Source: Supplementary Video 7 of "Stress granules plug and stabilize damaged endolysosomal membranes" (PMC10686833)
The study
The authors damage the membranes of endolysosomes in human macrophages and other cells, and ask how stress granules (membraneless clusters of RNA and protein in the cytoplasm) relate to the damage.

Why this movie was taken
It is one of five close-ups (Videos 3-7) cropped from two wider live recordings (Videos 1 and 2) to look at G3BP1 and galectin-3 in a small area of a cell. The cells are macrophages derived from human induced pluripotent stem cells, treated with 1 mM LLOMe, a compound that damages lysosomal membranes. Magenta: G3BP1-GFP, a core stress granule protein. Green: galectin-3-RFP, a cytosolic protein that binds sugars inside lysosomes, exposed only when the membrane is broken. Where both overlap, the colour tends to white. Single panel, superresolution microscope. The source recordings are maximum projections of z-stacks, one frame every 20 s; the crop presumably keeps this, but no clock is printed. Arrowheads, if visible, were added by the authors. Scale bar 2 µm.

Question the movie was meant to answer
Where and when do the G3BP1 and galectin-3 signals appear after LLOMe, and how are they arranged relative to each other?

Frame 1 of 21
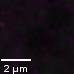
This patch of macrophage cytoplasm, about 5 µm across, has gathered neither reporter into a focus, although the cell around it is already responding to LLOMe. The wide recording it was cut from began 580 s earlier, and by now roughly 120 galectin-3 foci and 60 G3BP1 foci stand elsewhere in that cell. Macrophages carry many endolysosomes, acidic compartments whose membranes keep hydrolases and protons away from the cytosol. The inner face of that membrane is lined with heavily glycosylated proteins, so cytosolic galectin-3 cannot reach their sugars unless the membrane breaks. G3BP1 is normally dispersed in the cytosol too. In other stress settings, when translation stalls and mRNA is freed from ribosomes, G3BP1 binds that RNA and the two condense into stress granules.

LLOMe enters lysosomes, where cathepsin C is known to convert it into membrane-damaging polymers. Galectin-3 will therefore report where a membrane has opened far enough to admit protein, and G3BP1 where a condensate forms, so their order and spacing can be compared.

Near the centre, an organelle excludes the G3BP1 haze from a zone about 1.7 µm wide, where it is about half as strong as outside. The same zone persisted for over seven minutes beforehand in the wide recording, so this is a large vacuole, probably an endolysosome still closed to protein. Smaller leaks may precede galectin-3 entry and would not show.

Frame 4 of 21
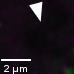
A small endolysosome at the margin of this patch has probably lost its membrane barrier: galectin-3 now forms a distinct focus there, after a trace one frame earlier. Galectin-3 is already present in the cytosol, so it needs no new synthesis; once a hole admits it, diffusion and binding to the exposed sugars can build a focus within one or two frames, 20-40 s. The focus is cut off by the edge of the crop, but in the wide recording it brightens in place, so a damaged endolysosome has not simply drifted in.

A faint G3BP1 speck joins it only in this frame, so galectin-3 leads here by about one interval. That order fits condensation following the break, though a dimmer G3BP1 signal could be detected later. The speck seems to sit on the inner side, but the two reporters are displaced in that direction throughout the cell, so they probably coincide.

Roughly 3 µm away, over the dark vacuole near the authors' arrowhead, neither protein has gathered above background. Damage therefore reaches endolysosomes one by one rather than all at once.

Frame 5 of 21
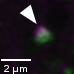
The large vacuole at the marked site has now probably ruptured, and G3BP1 gathers at the same place. Both proteins go from background to clear foci within one interval, so their order is unresolved here. Galectin-3 fills a patch about 1 µm across on one side of a dark zone that was already about 1.7 µm wide, so the break has exposed sugars over only part of this organelle so far.

G3BP1 appears as a cap shifted about 0.2 µm to one side of galectin-3. The two reporters are displaced by a similar amount in that direction throughout the cell, even in the haze before damage, so the cap may be a registration offset. Allowing for it, the two foci nearly coincide.

Such abrupt assembly where galectin-3 enters favours a trigger at the break over a purely cell-wide translation arrest. Leaking protons could act locally; in other cells, calcium leaking from lysosomes acts through ALIX and PKR to raise eIF2α phosphorylation and form stress granules (PMC11649789). This movie tests neither. At the margin, the G3BP1 speck persists beside galectin-3, making an early condensate there more credible.

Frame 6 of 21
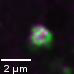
The ruptured vacuole is taking in more galectin-3, and G3BP1 is building up with it. Galectin-3 roughly triples within one interval and G3BP1 more than doubles; both now occupy about 1.4 µm. Galectin-3 forms a rough ring around a dimmer spot. The ring is smaller than the dark zone the vacuole occupied, so it need not outline the whole limiting membrane. It may be a patch of opened membrane whose middle holds less galectin-3, and compression makes the fine pattern unreliable.

G3BP1 fills that dimmer spot and overlaps the ring. Once the offset between the two reporters is allowed for, it shows no clear preference for one side, so the condensate seems to share galectin-3's territory. In a maximum projection, central G3BP1 may lie above or below the organelle, so this does not show entry into the lumen.

Because both signals strengthen in place, local assembly is more likely than a preformed pair drifting in. The marginal pair persists with little growth. Between the two sites a dim galectin-3 patch has emerged with hardly any G3BP1, probably another endolysosome beginning to open, so each seems to progress on its own schedule.

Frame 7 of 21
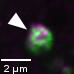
Both proteins are still accumulating on the ruptured vacuole at about the same pace, each gaining roughly a third in one interval. Galectin-3's territory widens from about 1.4 to 1.7 µm, mainly into a dim lobe on the side away from the first focus. That side was already dark cytosol-free space before rupture, so galectin-3 is more likely reaching further sugars of one existing vacuole than following a swelling membrane. A neighbouring endolysosome starting to rupture cannot be excluded.

G3BP1 strengthens mostly where it already was, including the galectin-3-poor spot, and enters the new lobe only weakly. A difference between the two proteins is therefore starting to appear: galectin-3 spreads wherever sugars become reachable, whereas the condensate probably stays near the place where it formed. The outer rims, where one reporter stands alone, say little because the two are slightly displaced.

In the marginal pair G3BP1 continues to rise while galectin-3 has levelled off. G3BP1 has also begun to show at the dim galectin-3 patch between the two sites, after galectin-3, as it did at the margin.

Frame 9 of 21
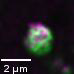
The G3BP1 condensate is growing again, and by now it is clearly stronger on the side of the ruptured vacuole where damage first appeared. Relative to galectin-3, G3BP1 is about twice as strong on that third of the organelle as on the far third, a difference that survives correction for the displacement between the reporters. The mixed zone on the adjoining shoulder strengthens too. This fits a condensate held near its starting place while galectin-3 spreads on. Its broad shape could mean that it wets the damaged membrane, but the thin outer rim that makes it look flattened is partly a registration effect. It could brace or cover a break; this movie has not shown sealing.

Galectin-3 fills in the dim lobe, making one rounded territory about 2 µm long, close to the size of the dark vacuole before rupture. That match favours progressive labelling of a single organelle over swelling or a second one rupturing beside it. Expansion has almost stopped, probably because galectin-3 has reached the limits of the organelle.

In the marginal pair, G3BP1 has more than doubled since it became clear, while galectin-3 stays level, so that condensate is growing after the break. The G3BP1 speck at the dim galectin-3 patch is strengthening as well.

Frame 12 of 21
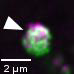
The G3BP1 condensate is now thickening more than spreading: over three intervals the G3BP1-rich zone keeps much the same breadth while total G3BP1 rises by about a tenth per interval, and the shoulder where it meets galectin-3 becomes nearly white. Continued recruitment of G3BP1, probably with RNA, to an anchored condensate would do this. Weaker G3BP1 also extends along the flank and toward the far pole, which remains mainly galectin-3.

On the flank, a small lobe containing both proteins strengthens, most sharply in the last interval, and moves the edge outward by about 0.3 µm. The membrane may be bulging or exposing more sugars there, or a small damaged endolysosome may be docked alongside; the projection cannot separate these.

Between this organelle and the marginal pair, the G3BP1 speck is clearer again. It lies in the dim galectin-3 patch that preceded it, and that patch has nearly levelled off, so this is probably a third damaged endolysosome, one with few accessible sugars, on which G3BP1 is still accumulating. The marginal pair changes little.

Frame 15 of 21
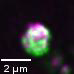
Both proteins keep accumulating on the ruptured vacuole while its outline holds at about 2 µm across, so this phase adds density rather than area. Galectin-3 brightens through the body and most of all at the far pole, so accessible sugars are not yet saturated. More protein may be entering, or more glycans becoming exposed, within the same membrane.

The G3BP1 condensate grows mainly where it meets galectin-3: the overlap widens into a nearly white band, though display saturation there hides the fine arrangement. A G3BP1-rich strip also becomes clearer across the galectin-3-poor zone. Some G3BP1 reaches the far pole too, but relative to galectin-3 it remains roughly half as strong there as on the side where damage began, so the condensate stays concentrated on that side. The flank lobe has almost stopped moving outward.

The smaller G3BP1 speck steadily strengthens within its dim galectin-3 patch, which gains little, making a condensate on a damaged endolysosome more likely. In the marginal pair, G3BP1 also goes on rising against nearly constant galectin-3, as it has since that focus appeared. At both places G3BP1 builds for minutes after galectin-3 has levelled off.

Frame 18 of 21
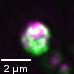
The response at this endolysosome is approaching a plateau, with the condensate consolidating on the half where it was already strongest. Most of the change comes in the first interval, when the G3BP1 domain and the mixed band beside it brighten; over the next two intervals they gain less, though saturation could hide further recruitment. The G3BP1 strip across the galectin-3-poor zone has become continuous with the rest of the domain, while the far half remains largely galectin-3. G3BP1 is therefore not simply following every galectin-3-accessible surface. Probably it adheres to a membrane region near the original break, since it lies where the first foci appeared, or its supply of RNA and protein is limiting.

The organelle neither collapses nor loses galectin-3, which fits a stable covering but does not show resealing: bound galectin-3 could remain after a hole closes. The smaller G3BP1 speck persists, slightly broader, within its dim galectin-3 patch. In the marginal pair G3BP1 has levelled off too. Its two signals still overlap, and the G3BP1 fringe on the inner side is in the direction in which the reporters are displaced across the cell, so it need not be a separate domain.

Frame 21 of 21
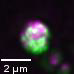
The damaged endolysosome and its G3BP1 condensate hold nearly steady for two intervals, supporting the plateau: recruitment and loss are roughly balanced, or both proteins have almost stopped accumulating. The galectin-3-labelled body stays about 2 µm across and the G3BP1-rich side keeps its place, so the polarity that emerged as galectin-3 spread away from the first focus lasts to the end.

Only in the last frame do both proteins dim together here, galectin-3 by about a tenth and G3BP1 slightly more, most at the far pole, and the mixed band looks patchier. The marginal pair dims as well, and many foci elsewhere in the cell fall a little in the same frame, so a change of focus is at least as likely as loosening of this condensate. One frame cannot show disassembly.

The smaller G3BP1 speck persists in its dim galectin-3 patch. A second dark zone beside the vacuole has gained no galectin-3, so it was either undamaged or not an endolysosome. Overall, G3BP1 and galectin-3 appear at the main site within the same interval, and a G3BP1-rich domain then persists where damage began while galectin-3 labels the whole body. That fits a condensate anchored to damaged membrane; whether it plugs the break or helps repair needs a test of membrane integrity with and without G3BP1.

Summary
Endolysosomal membranes keep lumenal sugars away from cytosolic galectin-3. A break lets galectin-3 in to bind them, while G3BP1, otherwise dispersed, condenses with RNA in the cytoplasm. The clip matches the last 21 frames of the wide recording one to one, so frames are 20 s apart and the clip begins 580 s into that recording, when many foci already exist elsewhere in the cell. At 0 s neither protein is gathered here, and a dark vacuole about 1.7 µm wide excludes G3BP1. By about 60 s (frame 4), galectin-3 marks a small, probably ruptured endolysosome at the margin, with fainter G3BP1. At about 80 s (frame 5), both proteins appear in a 1 µm patch on one side of the vacuole. By about 160 s (frame 9), galectin-3 has spread over a body about 2 µm long, while G3BP1 is strongest where damage began. Until about 340 s (frame 18) the response mostly adds density, and G3BP1 remains weaker at the far pole. The arrangement holds to about 400 s (frame 21), with a last-frame dimming that may be focus. This fits a condensate anchored to damaged membrane, probably started by a local signal from the break. The movie tests neither that signal nor membrane sealing.

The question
The movie answers partly. On place, G3BP1 gathers at galectin-3-marked endolysosomes, and from frame 9 it is relatively about twice as strong on the side first damaged as at the far pole. The crisp outer cap is less certain: the two reporters are displaced by about 0.15-0.25 µm in the cap's direction throughout the cell, even before damage, which can account for the offset of the first foci (frame 5) and much of the later rim. The unequal distribution survives correction. On timing, both proteins appear at the main site between frames 4 and 5, so their order there is unresolved. At two smaller sites galectin-3 is detected one to two frames before G3BP1, which then keeps rising for minutes after galectin-3 levels off, although unequal brightness could exaggerate the lead. Delay after LLOMe is unknown, because no frame shows its addition. The maximum projection cannot separate G3BP1 on the outer surface from G3BP1 above, below or inside the organelle, and one well-followed organelle cannot show how general the pattern is.

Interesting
1. G3BP1 stays concentrated where the first foci appeared, although galectin-3 goes on to label the whole body. The domain may mark the original break or a distinct membrane patch. Persistence is clear; the cause is a guess. Fast 3D imaging with an early damage marker such as an ESCRT protein, plus bead-based channel registration, would test it.

2. A smaller G3BP1 speck (frames 7 to 21) grows inside a dim galectin-3 patch that appeared first (frames 5 to 6). It is probably a condensate on an endolysosome with few accessible sugars or a small hole. The order is fairly clear, the organelle less so. A LAMP1 label with a lumenal pH sensor would decide.

3. The galectin-3 territory grows from about 1 µm (frame 5) to about 2 µm (frame 9), inside a dark zone that was already about 1.7 µm wide. Labelling therefore probably spreads over an existing vacuole instead of following a swelling one, although slight swelling remains possible. A membrane label present before damage would confirm it.

